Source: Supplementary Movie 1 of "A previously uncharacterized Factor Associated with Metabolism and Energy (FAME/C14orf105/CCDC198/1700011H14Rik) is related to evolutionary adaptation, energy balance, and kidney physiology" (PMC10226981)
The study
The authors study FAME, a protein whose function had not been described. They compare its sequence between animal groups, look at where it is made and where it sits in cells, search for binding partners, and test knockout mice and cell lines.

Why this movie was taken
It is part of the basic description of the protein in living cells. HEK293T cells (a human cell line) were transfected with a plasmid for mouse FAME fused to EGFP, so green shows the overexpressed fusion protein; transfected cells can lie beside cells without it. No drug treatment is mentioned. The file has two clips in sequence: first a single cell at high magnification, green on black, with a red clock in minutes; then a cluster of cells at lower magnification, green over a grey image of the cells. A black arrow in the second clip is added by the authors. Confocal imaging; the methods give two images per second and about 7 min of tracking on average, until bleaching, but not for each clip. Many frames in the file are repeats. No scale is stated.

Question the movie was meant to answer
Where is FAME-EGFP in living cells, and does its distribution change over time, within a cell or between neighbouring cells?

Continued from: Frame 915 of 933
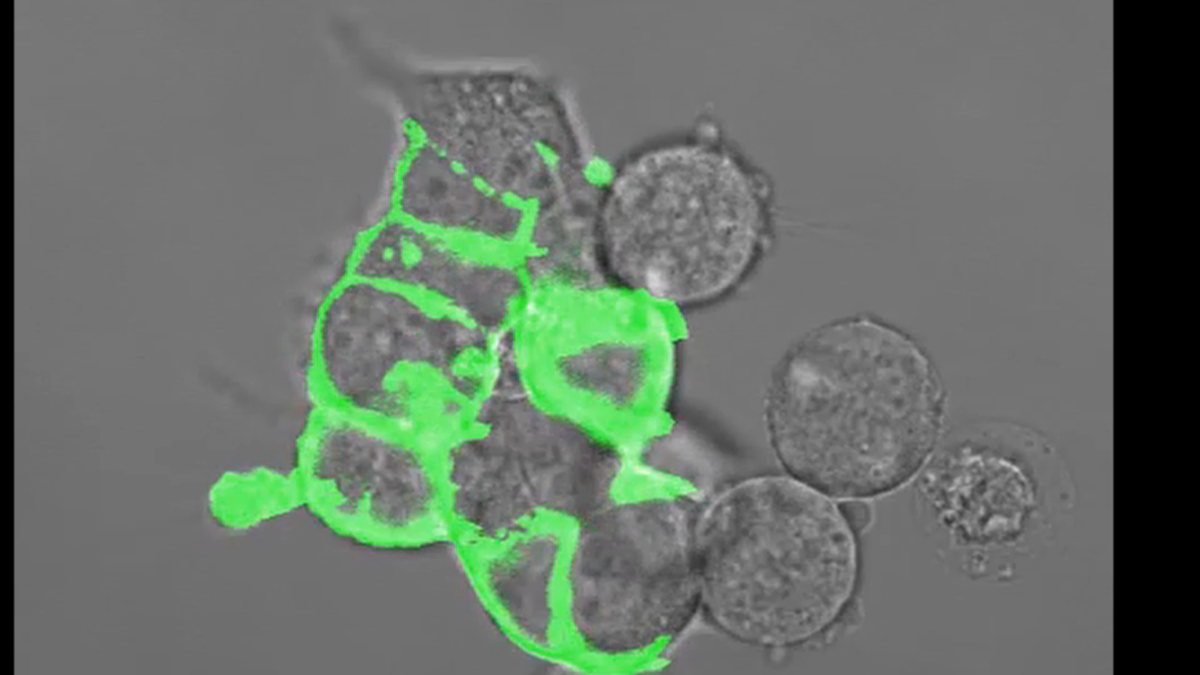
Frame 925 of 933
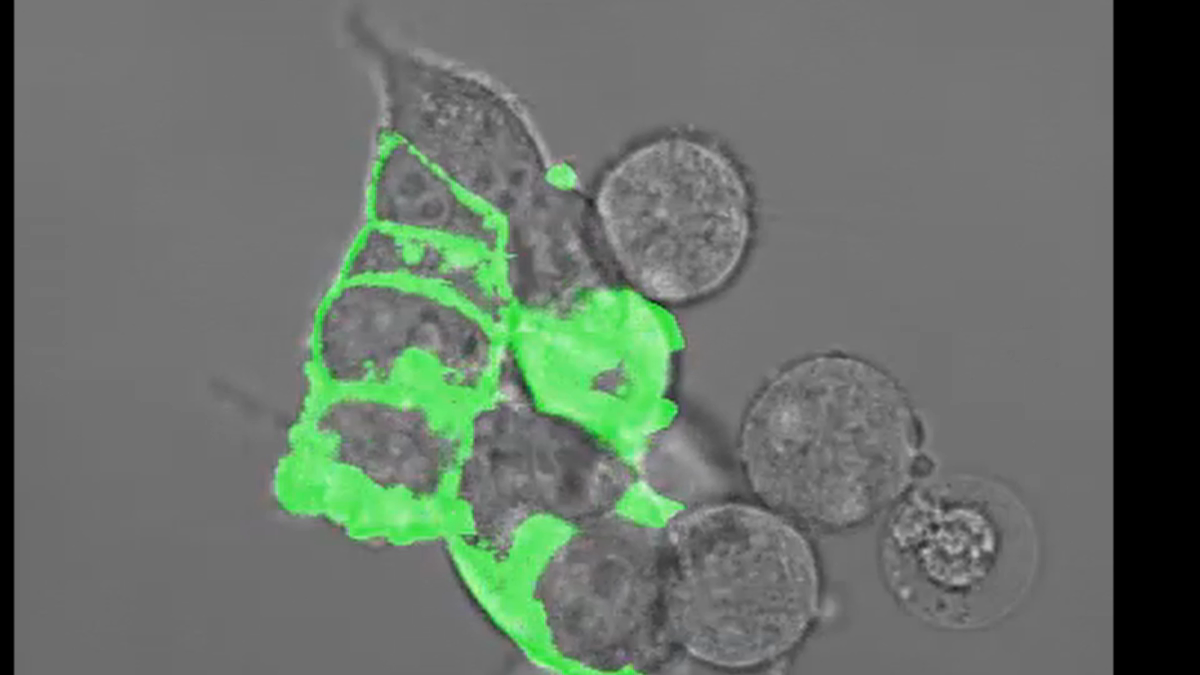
The left-hand cell finishes pulling in its process, and its FAME-EGFP gathers in a thick, lobed band along its free lower edge. The labelled stub first draws against the cell body, then is absorbed into the edge, whose outline changes from smooth to scalloped. Actomyosin contraction probably bunches slack membrane and cytoplasm into folds or blebs there. The band is continuous with this cell's own margin, which favours its own expression over transfer, although a wrapping neighbour could look similar.

In the lower group, a labelled loop with a dark centre fills in to a solid wedge, while the FAME-rich cell's dark nuclear area shrinks to a small hole. Both fit cells rounding up or the plane passing off their nuclei; FAME entering the nucleus need not be invoked.

The compact labelled body stays with the upper cell's edge as its round neighbour separates, so no handover occurs. The oval cell shows no label, leaving lasting transfer or uptake undemonstrated.

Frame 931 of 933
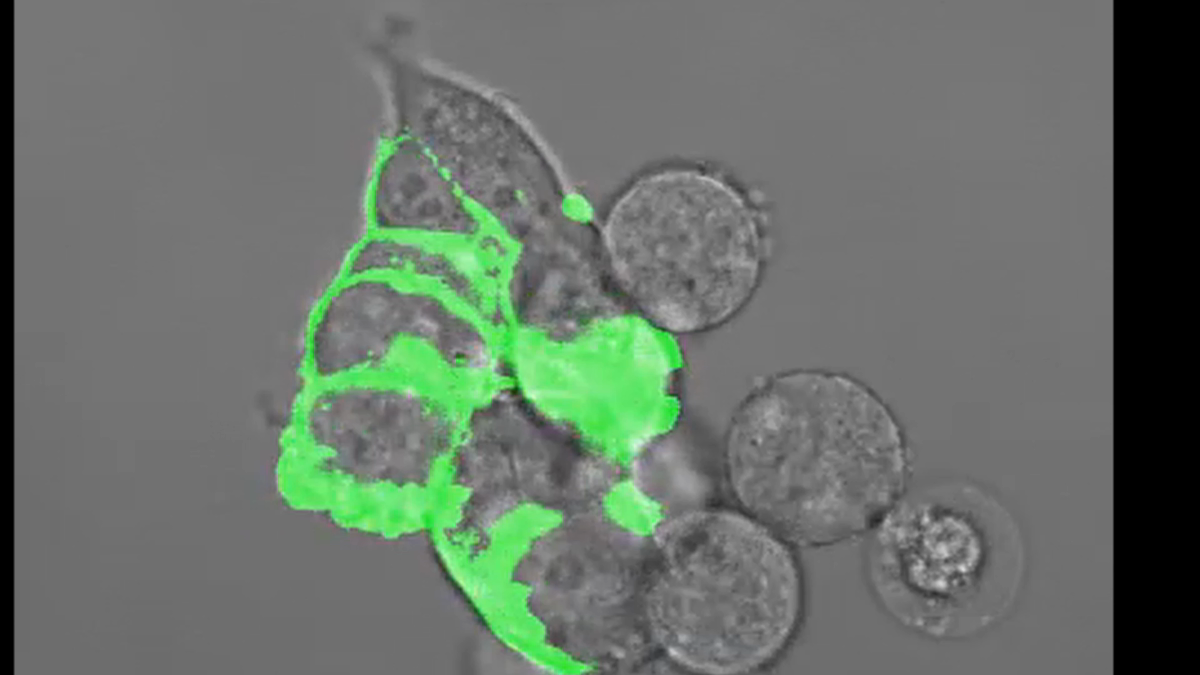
The cells keep rounding and packing together, and the movie ends without clear passage of FAME-EGFP from one cell into another. The FAME-rich cell's last dark nuclear area closes over; the focal plane has probably passed off its nucleus, since that area was already shrinking. The labelled piece below this cell, previously almost touching its tapered end, becomes compact and stands apart. Tension may have severed a thin neck, but a link outside this plane could remain.

In the small upper left neighbour, separate dots give way to a broad labelled area with small dark holes, while a border just above breaks into beads. Such switching fits a sheet or vesicles cut at changing heights, and does not show uptake. The compact body still sits on the upper cell's edge; its round neighbour and the oval cell stay unlabelled.

Across both clips, FAME marks mobile cytoplasmic bodies and dynamic cell margins. Surface transfer to the oval cell remains possible, but lasting membrane sharing is unproven.

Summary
FAME-EGFP in HEK293T cells sits on mobile cytoplasmic bodies and at cell margins, and stays low in the nucleus. In the first cell (0 to about 3.1 min), well over a hundred puncta change position within tens of seconds while the cell's outline and overall FAME layout hold. Clumps beside the nucleus open into a branched array (0.86–1.15 min), draw together (1.24–1.43 min) and regroup. Most bodies wander, but straight runs occur about twice as often as chance predicts, outward and inward alike. This fits vesicles carried along microtubules by opposing motors, though no organelle or motor was labelled.

The second clip shows no clock. A FAME-rich cell lies among neighbours with dark interiors and labelled borders (frame 771). Its lobe withdraws and a gap opens (781–791), arms re-extend (805), and the cell then rounds, leaving a patch on the oval cell joined by a thread (853) that vanishes (867). Meanwhile label in the left-hand cells grows almost fourfold in area (771–897). The cluster draws together from 877, the oval cell's patch is gone from view by 907, and cells end rounded and packed, probably through actomyosin contraction.

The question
The movie answers partly. Location is clear: FAME-EGFP is on cytoplasmic puncta (frames 51–649) and at cell borders (771–931), with little in the nucleus. Within one cell, puncta rearrange continually without net redistribution (compare 51 and 607). Across the cluster, labelled margins change greatly as cells spread, retract and round.

The authors read the label on the oval cell as transfer by shared or fused membrane. The movie supports material on that cell's surface: a patch has no visible link from 867 to 897, but a strand outside the focal plane is possible, and the patch is a sliver at 901 and absent at 907. No label was seen entering a neighbour, and the left-hand cells probably express FAME themselves.

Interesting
1. FAME appears mainly on puncta in the first cell but at borders in the cluster. Expression level could shift it between endosomes and plasma membrane, or saturated display could exaggerate the contrast. Confidence: moderate that the patterns differ, low on cause. Test: endogenous tagging, graded expression, and endosome and membrane markers.

2. The left-hand cells gain label steadily at borders and beside dark nuclei (771–897), and one cell's dark process becomes strongly labelled as it retracts (907–915). Rising expression plus concentration on folded membrane would explain both without transfer. Confidence: moderate for expression, low to moderate for concentration, since focus could contribute. Test: mix FAME-EGFP cells with untransfected cells carrying a second marker, and use z-stacks with a neutral membrane dye.

3. Most cells to the right round up. A cell with a granular centre inside a clear, swollen outline, resembling a dying cell, comes into view beyond the oval cell by 859 already in that state, so it was not seen to die here. Light or culture stress could drive the rounding and shed FAME-marked membrane. Confidence: moderate for stress, low for shedding. Test: lower light dose, EGFP-only controls and a viability dye.

